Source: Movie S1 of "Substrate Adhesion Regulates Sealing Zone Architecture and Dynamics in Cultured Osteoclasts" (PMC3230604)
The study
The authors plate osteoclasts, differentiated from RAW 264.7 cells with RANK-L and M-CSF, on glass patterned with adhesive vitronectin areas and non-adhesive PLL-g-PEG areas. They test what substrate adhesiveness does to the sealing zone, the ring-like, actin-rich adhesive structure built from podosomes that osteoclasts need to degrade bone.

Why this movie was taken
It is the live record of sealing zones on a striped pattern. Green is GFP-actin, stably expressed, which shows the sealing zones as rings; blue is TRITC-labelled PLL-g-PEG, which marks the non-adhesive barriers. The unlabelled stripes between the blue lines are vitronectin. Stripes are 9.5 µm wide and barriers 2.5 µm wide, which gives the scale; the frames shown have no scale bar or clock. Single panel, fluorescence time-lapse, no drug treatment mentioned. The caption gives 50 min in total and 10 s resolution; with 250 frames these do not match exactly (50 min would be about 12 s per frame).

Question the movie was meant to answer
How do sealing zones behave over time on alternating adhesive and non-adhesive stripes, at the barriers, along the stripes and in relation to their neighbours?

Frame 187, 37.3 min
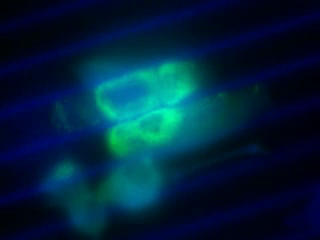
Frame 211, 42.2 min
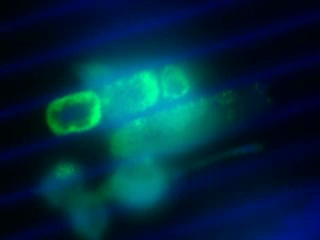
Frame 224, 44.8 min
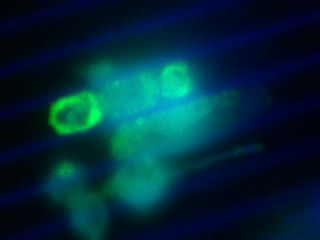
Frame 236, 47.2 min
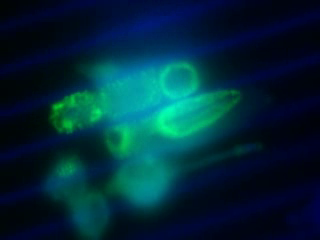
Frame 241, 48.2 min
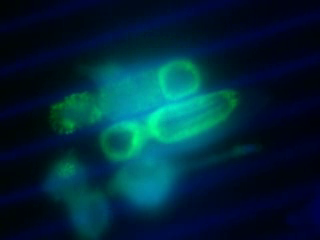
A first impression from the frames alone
The left ring is strongest when most other belts are gone, and breaks up as the lower stripe rebuilds. Seen: the reborn left ring is thin and faint at 38.6 min. It brightens at 40.0-41.4 min while the lower, right and middle rings dismantle, and is the thickest, brightest belt at 42-45 min. It fragments and dims from 45.6 min, as two rings assemble on the lower stripe and the right ring reopens. Inference: belts on different stripes may draw on a shared limited pool (G-actin, Arp2/3, integrin or another podosome component), so PLL-g-PEG would block adhesion but not competition through the cytoplasm. This goes beyond purely local control. It is one anticorrelated episode and could be coincidence, normal ring maturation, or focus. It also requires the left ring to share cytoplasm with the others, which is not shown.

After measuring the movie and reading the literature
One actin ring peaks while its neighbours fade
In one cluster of bone-eating cells, one actin ring grew brightest after its neighbours collapsed and broke up as they reformed; this is real in the single movie available, but whether the rings compete for a shared supply is untested and the evidence for it is weak.

The tests that would decide the cause cannot be run: whether the left ring shares cytoplasm with its neighbours, what happens when one ring is dismantled on purpose, and whether other cells do the same. There is one movie and one full episode.

The sequence itself is real. Sealing zones, the actin rings with which osteoclasts grip their substrate, sit side by side on adhesive stripes. The left ring appears around frame 186, reaches a plateau by 207 and falls from 229. The lower and right belts are largely gone by 193, the middle by about 205, and the lower stripe reassembles from 228-231. The left maximum is 1.4-1.6 times that of its two earlier lives. A neighbour's podosome cluster and the blue stripes argue against gain or focus as the cause. One correction: the right ring reopened at frames 211-219 without cost to the left ring, then collapsed again.

Does the left ring feed on what others release? The evidence is divided. For: counted over 20-frame windows, left opposed 7 of 9 large changes in other rings, and rose in 5 of 5 collapses, which form about three separate episodes; 4 of 4 non-overlapping episodes were opposed (p about 0.015). This went against my first reading, that the phases were chance. Yet the result depends on the window: p was below 0.05 in 5 of 18 settings, all at 20 frames. Rates before frame 180 are uncorrelated (r = -0.04), and the strong late correlation (r = -0.84) comes from a window chosen for showing it.

Against a common pool: the other four rings do not oppose each other (3 opposite, 9 same, 15 flat of 27 pairs). Total belt actin is not conserved, and the upper and right rings are brightest when the total is greatest. While the left region brightened, the rest of the cluster brightened too, though widefield mass balance is rough.

So the left ring is somewhat out of phase, and only it. Mostly independent turnover remains the simplest account, at about even odds. A cell-wide change in shape or contractility, with the left ring responding differently, is the main rival: belts collapse in sequence as total fluorescence dips, and the left ring breaks into dots like those after blebbistatin in Figure S2. The left ring may also belong to another cell; its junction with the middle ring never fuses, but arrest within one cell looks the same.

The paper reports formation and breakdown of rings in this movie, not their relative timing, and no figure plots it. Competition for finite actin is known elsewhere; I found no test between sealing zones. What is new is one descriptive case, mechanism open.

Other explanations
1. Shared limited pool in one cytoplasm (about 18%). For: 5 of 5 collapses with left rising, late r = -0.84, highest left at lowest total. Against: opposition is specific to left (as responders, middle, right, lower and upper give circular-shift p = 0.51-0.88); no conserved total; no matching loss elsewhere; right's reopening at f211-219 cost left nothing. Same cytoplasm not shown.
2. Cell-wide contractility, shape or adhesion change, left responding oppositely, for instance as an edge region or a pulled neighbour (about 27%). For: lower, right and middle collapse in sequence over f174-205 while cluster fluorescence falls 2476 -> 1910 and recovers; others mostly move together or not at all; left breaks into dots like Fig S2 after blebbistatin. Against: no force, height or myosin readout.
3. Focus, gain or bleaching (about 5%). Against: steady neighbour cluster and blue stripes. The neighbour body's 40% brightening is unexplained.
Cell identity (cuts across these; undecided). Left as a separate cell, for: the left/middle junction stays at x about 110-117 px to f200 with no barrier and never fuses, while two rings on the lower stripe fuse. Against: arrest also occurs between rings of one cell; diffuse GFP runs into the left area when left is gone, though blur could do that.

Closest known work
PMC4961066 (opened, passages) is nearest in idea: review of competition of actin assembly factors for a finite G-actin pool in cells. Differs: network types, not sealing zones in one cell.
PMC6586355 (opened, passages): actin networks sized by relative assembly rate in a competing environment; beads in vitro.
PMC3230604 (source, opened): the same movie; formation and breakdown reported, not timing between rings.
PMC9255968 (opened, passages): actin cores in sealing zones on bone synchronise locally (about 700 nm); within a ring, not between rings; favours local control.
PMC5979552 (opened, passages): podosome rings as self-organised actin-wave-like structures with fusion and fission; fits ordinary turnover.
PMC1779809 (opened, passages): actin rises as podosomes pack into sealing-zone-like structures; maturation can brighten a belt.
Batsir, Geiger and Kam 2017 seen only as a reference in PMC5979552; not read.
What is left as new: one descriptive case of a left ring out of phase with its neighbours, mechanism open.

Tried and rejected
Gain change: not supported. Display autoscaling suspected because frame maxima stay near 245, but 99.9th percentiles range 215-251 and the neighbour cluster is steady. Circular-shift correlation p = 0.01 for all frames weakened to 0.06 with phase-randomised surrogates. Lag test: rate correlation about -0.7 over lags 0 to +6 and again at -15, so no direction. Pairwise rates: left negative with each ring (-0.14 to -0.38; only left-middle p = 0.04, uncorrected); other pairs near zero or positive. Event count: opposed my first conclusion at the 20-frame window but was not robust to window. Cell identity from diffuse profiles: inconclusive. Mass balance is approximate in widefield.

